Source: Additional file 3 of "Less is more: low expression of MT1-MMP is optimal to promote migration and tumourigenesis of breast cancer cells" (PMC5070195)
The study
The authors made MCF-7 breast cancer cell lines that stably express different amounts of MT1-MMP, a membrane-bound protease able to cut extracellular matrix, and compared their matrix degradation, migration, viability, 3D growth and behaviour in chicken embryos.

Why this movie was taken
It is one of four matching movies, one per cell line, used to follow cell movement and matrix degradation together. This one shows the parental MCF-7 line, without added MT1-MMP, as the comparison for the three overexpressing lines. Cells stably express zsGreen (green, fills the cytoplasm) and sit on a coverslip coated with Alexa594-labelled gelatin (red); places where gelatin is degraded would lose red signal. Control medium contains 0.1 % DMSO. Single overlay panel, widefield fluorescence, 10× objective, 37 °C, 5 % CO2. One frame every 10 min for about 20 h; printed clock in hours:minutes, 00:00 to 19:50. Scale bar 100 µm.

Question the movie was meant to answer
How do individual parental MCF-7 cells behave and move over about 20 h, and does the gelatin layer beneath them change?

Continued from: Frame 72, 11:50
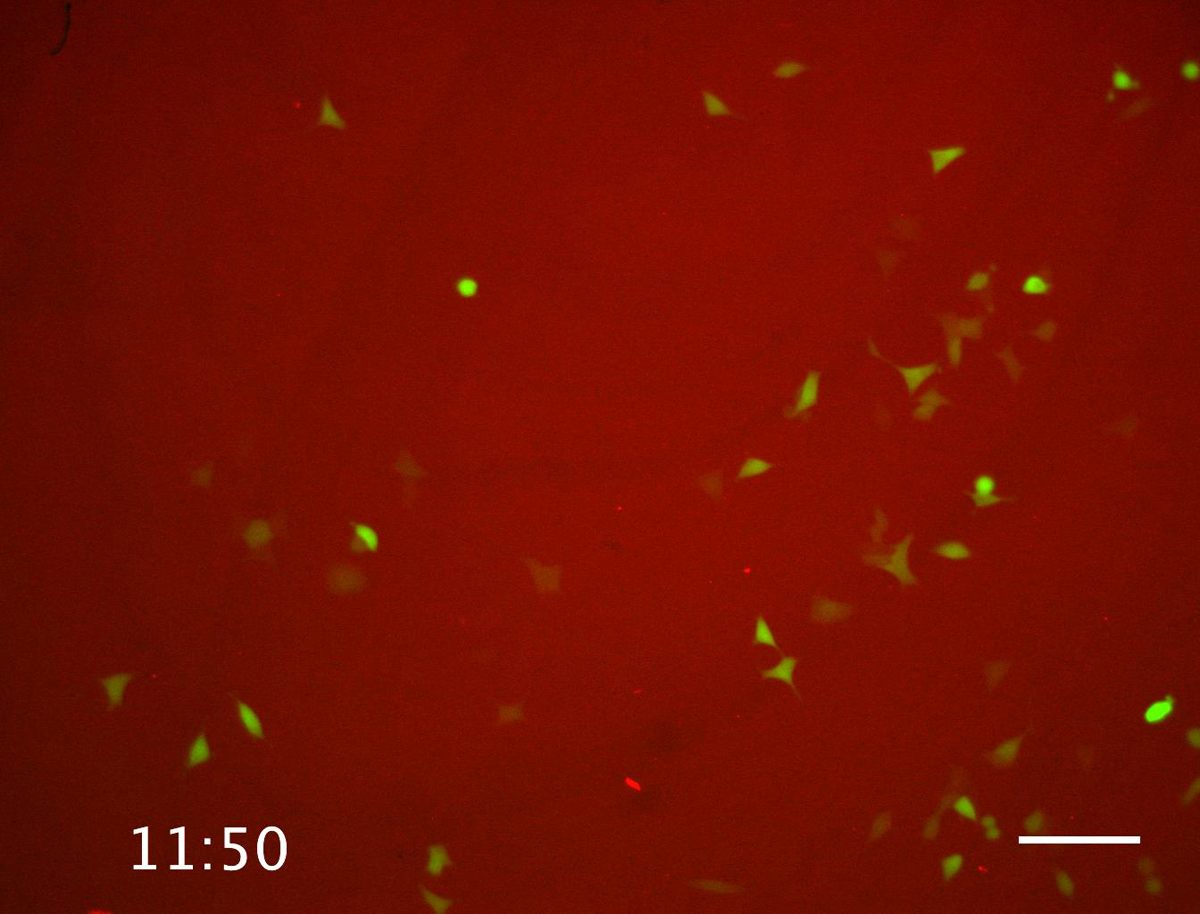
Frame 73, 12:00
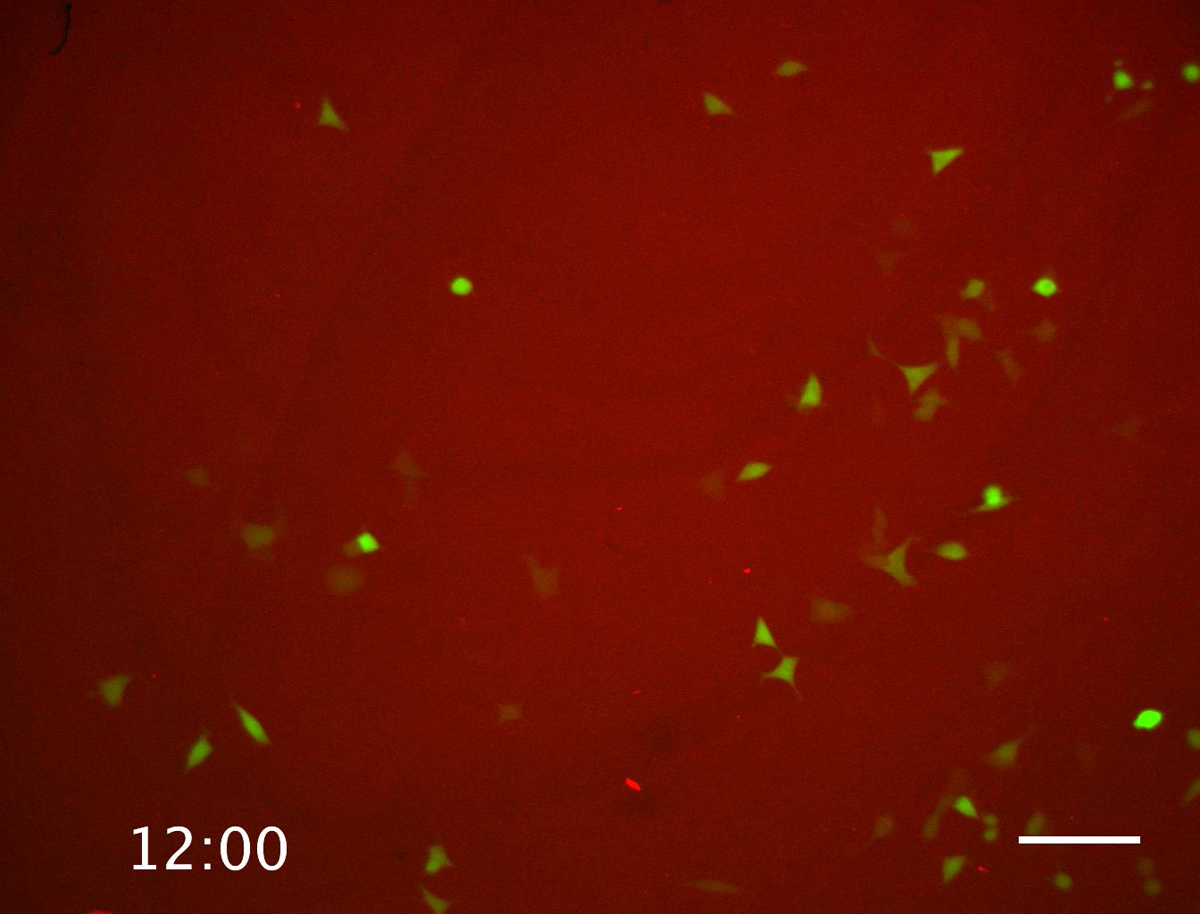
The cells are mostly trading grips on the gelatin rather than travelling, and adhesion strength seems to decide which ones move. In the right-hand group, the bright round cell shifts about 12 µm onto its flat partner, which shifts less, so the two overlap again. The flat cell's points stay extended, so it is probably the anchored one, with the round cell riding on or held to it.

The very bright right-edge cell withdraws its upper knob and moves about 10 µm the opposite way, as expected if a rear attachment let go and the cell contracted forward. The round sister in the upper right cluster exchanges its flat base for side points and moves about 8 µm outward, so its grip is still unsettled.

At the top right, a round cell now has small separate bodies beside it; these could be blebs, retraction remnants or early fragmentation of a dying cell. The tiny two-lobed body at lower right stays paired, and the isolated ball drifts without a furrow. Vacated gelatin shows no holes or tracks.

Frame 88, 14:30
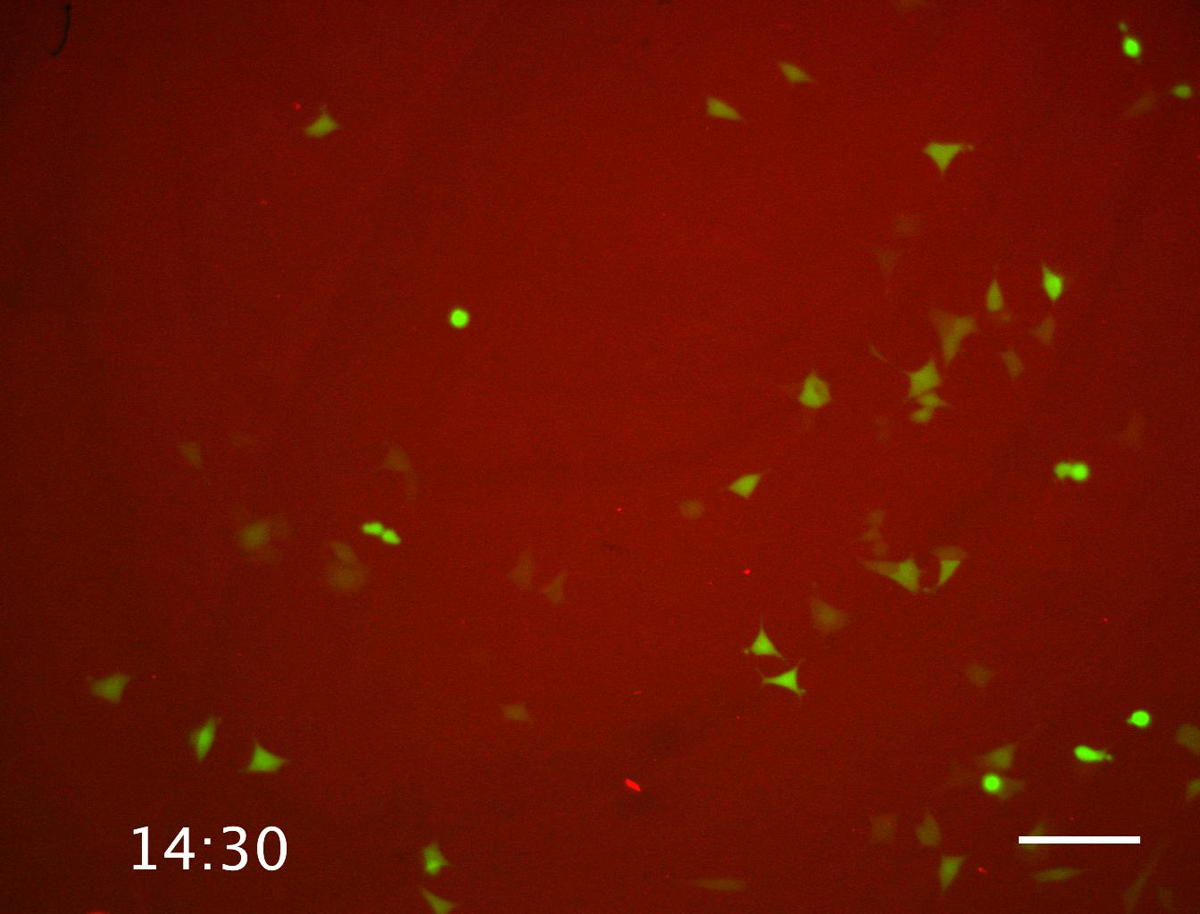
A cell in the left group divides, while two older pairs show that adhesion decides when cells part or travel. The bright left-group cell, angular at 13:20, is a smooth ball from 13:40 to 14:10, then two equal bodies at 14:20, about 17 µm apart, as expected after anaphase and cytokinesis. Rounding to cleavage thus takes roughly 40–50 min.

The very bright right-edge body instead spreads into a multi-pointed form by 13:20, then separates into two by 13:50, about 50 µm apart at 14:30. With no rounding beforehand, these are probably the daughters formed at 08:40, finally pulled apart by opposing traction.

In the right-hand group, the flat partner keeps its points until about 13:50, then contracts beside the bright round cell; the pair then shifts some 55 µm between 14:00 and 14:30. This supports the flat cell as anchor, although drift may contribute.

The isolated ball remains undivided after nearly five hours, making normal mitosis unlikely. The round sister in the upper right cluster has re-adhered with points. Vacated gelatin shows no holes or tracks.

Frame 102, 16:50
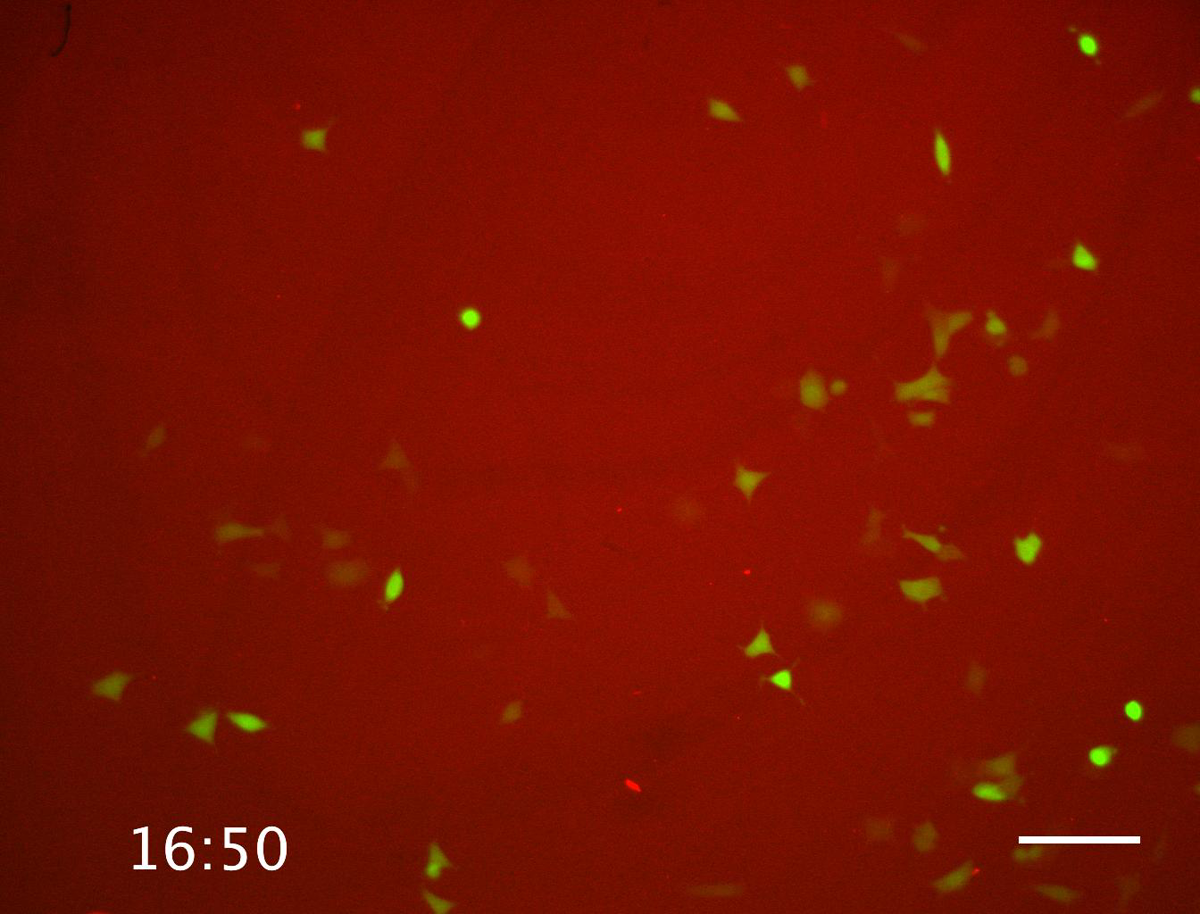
The parental cells are still dividing and resettling, while adhesion keeps most of them local. At lower right, the bright ball lying against dim neighbours splits into two small touching bodies by 14:50, probably a division; they close into one oval by 15:20 and gradually flatten, like earlier pairs. The left-group daughters also become a single outline by 14:50, shift some 40 µm, and form a spindle by 16:50. Sister overlap is likely, but failed cytokinesis is not excluded.

In the right-hand group, the triangle balls up by 15:20, contacts its neighbour by 15:40, then respreads as a thin spindle without dividing, fitting adhesion release and re-gripping. The bright pair travels about 75 µm as one cell briefly flattens, rounds and rejoins its partner, so contact outlasts changes in grip.

The top-right cell moves about 35 µm intact, weakening the fragmentation idea. The isolated ball remains undivided. Vacated gelatin shows no holes or tracks.

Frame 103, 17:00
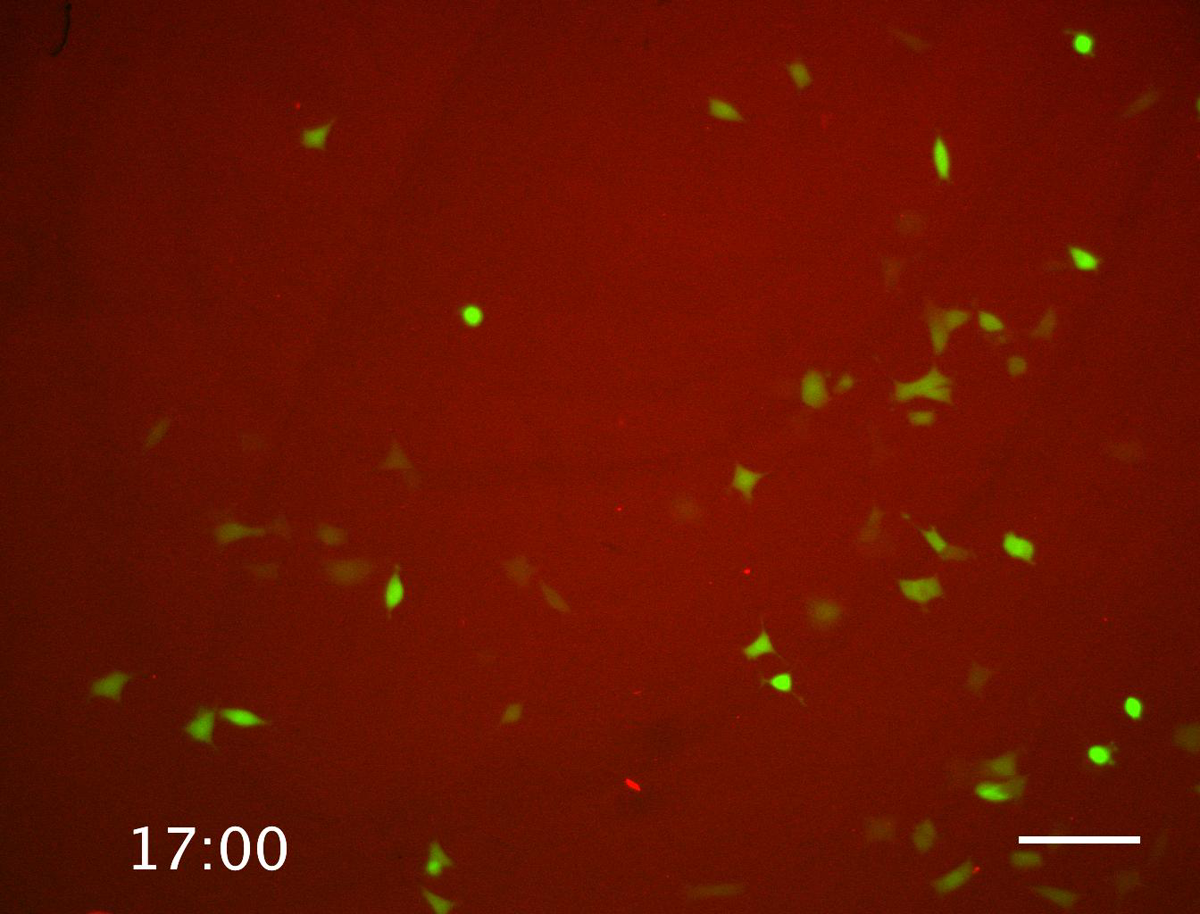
Over these ten minutes most cells stay in place and rework their grip on the gelatin, extending some points while releasing others. The bright spindle in the left group loses its bent lower-left tail and gains fine tips at both ends, with its centre moving only about 4 µm, so it is probably rebuilding opposed adhesions. Below it, the elongated cell shifts about 5 µm toward its triangular neighbour and nearly closes the gap, too little yet to call a junction.

Elsewhere release dominates: the top-right cell withdraws most of its short points and rounds up, though early mitotic rounding is possible. In the right-hand group, the bright two-lobed body smooths into an oblique oval and shifts about 8 µm, fitting contraction or overlap of two cells, while its thin spindle neighbour redirects its upper tip.

The isolated ball remains undivided, and gelatin uncovered by these small movements shows no holes or tracks.

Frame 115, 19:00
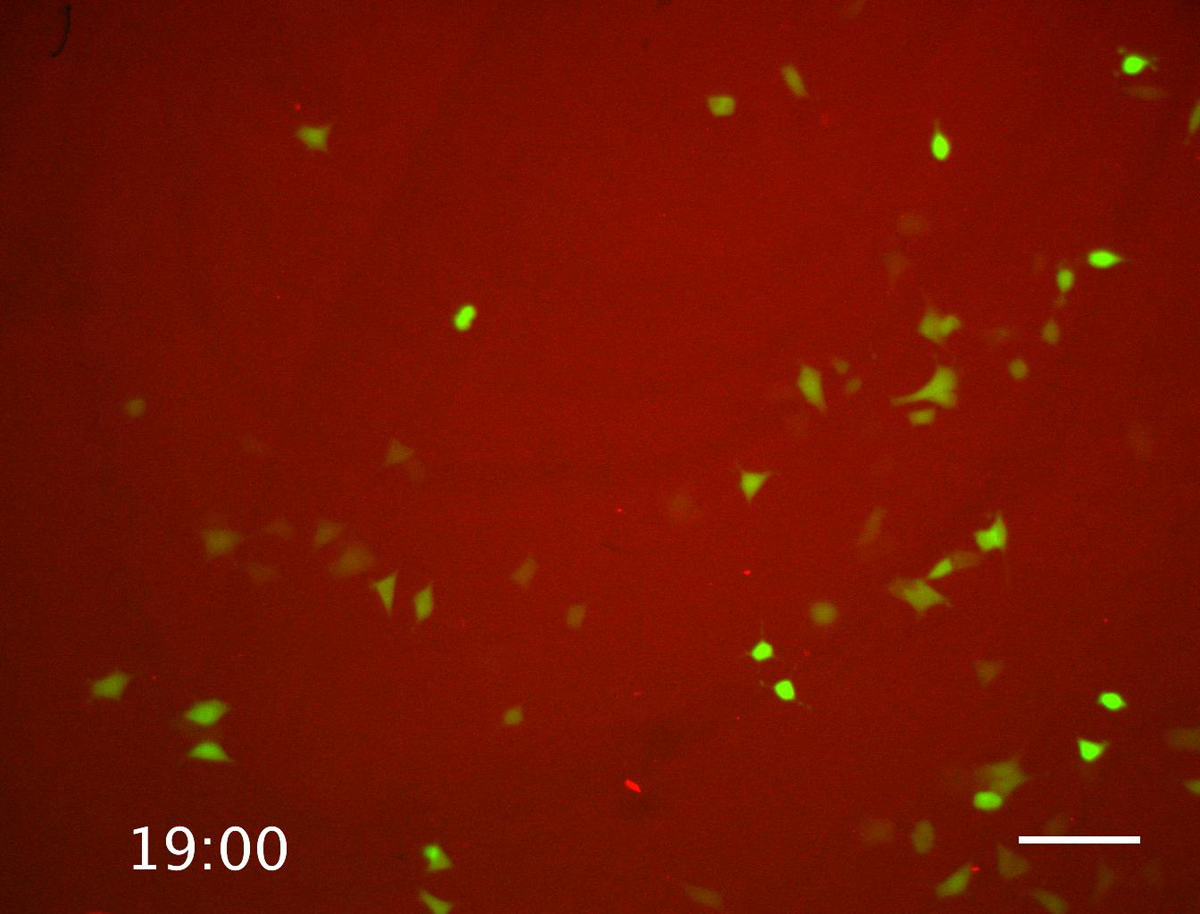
The parental cells keep dividing, and the isolated ball finally divides too. Still round at 18:30, it becomes two touching bodies by 18:40 and stays two-lobed at 19:00. It had been round for about nine hours and slowly widened from about 17 to 20 µm. That favours a weakly attached interphase cell that grew and then divided, since the left-group cell took under an hour from rounding to cleavage; a prolonged mitosis is not excluded, and brighter zsGreen would also widen the outline.

In the upper right cluster, one cell of a flat, touching group rounds up at 18:00 and becomes two bodies by 18:40–18:50, a probable division among spread neighbours. At the top, a pointed cell rounds by 17:50, shows two small bodies at 18:20 and resettles as one outline, probably another. The left-group daughters flatten by 17:20 into one broad, dimmer outline, then resolve into two cells by 18:20 and stand about 33 µm apart, arguing against failed cytokinesis.

Also in the upper right cluster, one cell shifts some 70 µm toward a bright neighbour, with a large step between 18:00 and 18:20 that suggests sudden release, perhaps with drift. Vacated gelatin shows no holes or tracks.

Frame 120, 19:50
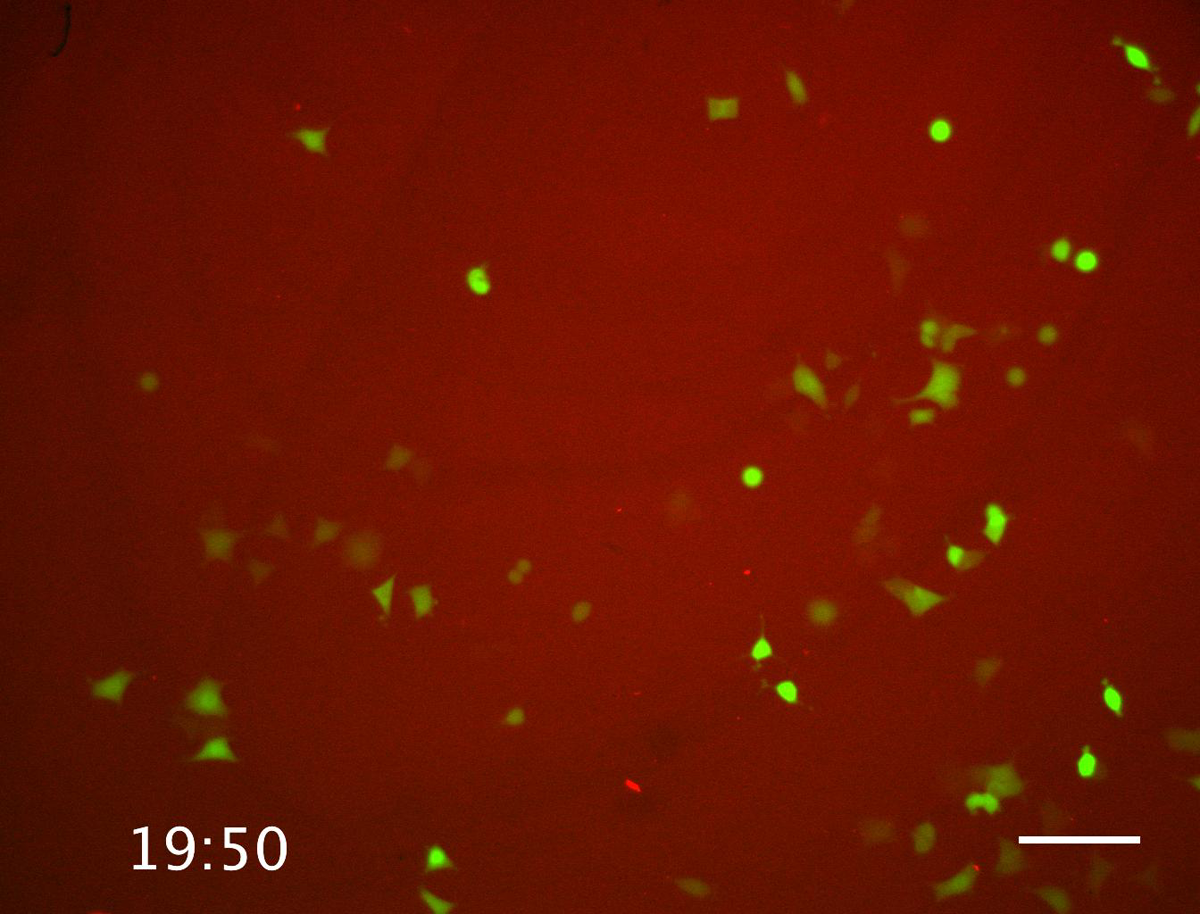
The parental cells end the movie still cycling. In the centre, a dim angular cell rounds at 19:10 and becomes two small touching bodies by 19:40, a probable division. In the upper right cluster, the flat cell beside the newest daughters brightens into a ball by 19:30 and looks two-lobed by 19:50, probably dividing as well. The bright lower-right cell also becomes two-lobed, but it held the 14:50 daughters, so they may only be coming apart again.

Three other cells lose their points and become smooth balls by 19:30–19:40: the central triangle, the tailed cell near the top and the bright spindle in the upper right cluster. Mitotic entry is likely, but adhesion release has looked the same before. The spindle's neighbour shifts about 25 µm alongside it and rounds too. The two-lobed body in the right-hand group extends a long upper tip, then recoils by 19:50, while the isolated daughters travel about 30 µm still joined.

Vacated gelatin shows no holes or tracks. Over nearly 20 h, then, these cells gripped, wandered mostly locally and divided without detectable matrix clearance, though 10× imaging could miss small pits beneath cells.

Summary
The parental MCF-7 cells probably live by a balance between integrin grip on gelatin, actomyosin tension and reversible contact with neighbours. At 00:00 they sit as singles and compact clusters; by 02:30 several clusters have loosened. Afterwards cells repeatedly flatten into spindles or triangles, let go, round up and re-grip, often within 10–30 min. Most travel is short and undirected: the isolated cell ends roughly 100 µm from its start, and the bright central pair stays within a few tens of micrometres of where it began while its spacing varies from contact to about 50 µm.

Cells also keep cycling, with at least a dozen probable divisions. The clearest are at 03:10, 07:00 and 18:40 (upper right cluster), 05:00 and 07:40 (right-hand group), 08:40 (right edge), 11:50 (lower right), 14:20 (left group) and 18:40 (isolated ball). Daughters usually stay touching, flatten and separate later, sometimes up to about 105 µm by 10:20. Rounding alone proved a poor guide to mitosis. Gelatin vacated by moving or dividing cells stays continuous to 19:50.

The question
Mostly answered. Individual cells protrude, retract, change polarity, touch and part, and divide, with mostly local wandering and occasional jumps of tens of micrometres. Comparing 00:00, 05:20, 09:50, 12:00 and 19:50 shows this, while 04:50–05:00 shows that single steps take minutes.

No local gelatin loss is detectable: sites that cells covered and then left match never-visited gelatin to within about 1 %. The faint dark patch below the central pair is present at 00:00 and does not change. The assay can show loss: in the matching movies of two overexpressing lines (Additional files 4 and 5), dark clearings open around cells and cover roughly 25 % and 8 % of vacated ground; the third line (Additional file 6) shows almost none. Small pits hidden under bright cells, or slight uniform thinning, could still be missed at 10×. Some movement of round cells may be drift, and one field per line is too few to compare migration.

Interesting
1. The isolated cell rounds by 09:40, stays round about nine hours while widening from about 17 to 20 µm, then divides by 18:40; the right-edge cell is round from 05:00 to 08:30 before dividing. Weakly attached interphase cells that keep growing fit best, but mitosis delayed by poor attachment or spindle stress is possible. I am sure of the timing, moderately confident of the cause. A histone reporter with phase contrast would separate them.

2. Daughters often merge into one outline and part hours later (left group: 14:20 to 18:20; right edge: 08:40 to 13:50), and one upper right sister then moves while the other stays. Lingering midbodies or cadherin contact could hold them. Confidence is moderate, since overlap confuses outlines. Midbody and E-cadherin reporters, with cadherin blocking, would test this.

3. Compact clusters loosen early, and most cells stay apart despite the E-cadherin expected in MCF-7, yet in the upper right cluster a few flattened cells come into contact by about 13:00 and stay together to 19:50. Spreading may first favour matrix grip, with junctions maturing only between well-spread cells. Confidence is moderate for the behaviour, low for the cause. Varying density, coating and time after plating, with integrin blocking and junction imaging, would help.

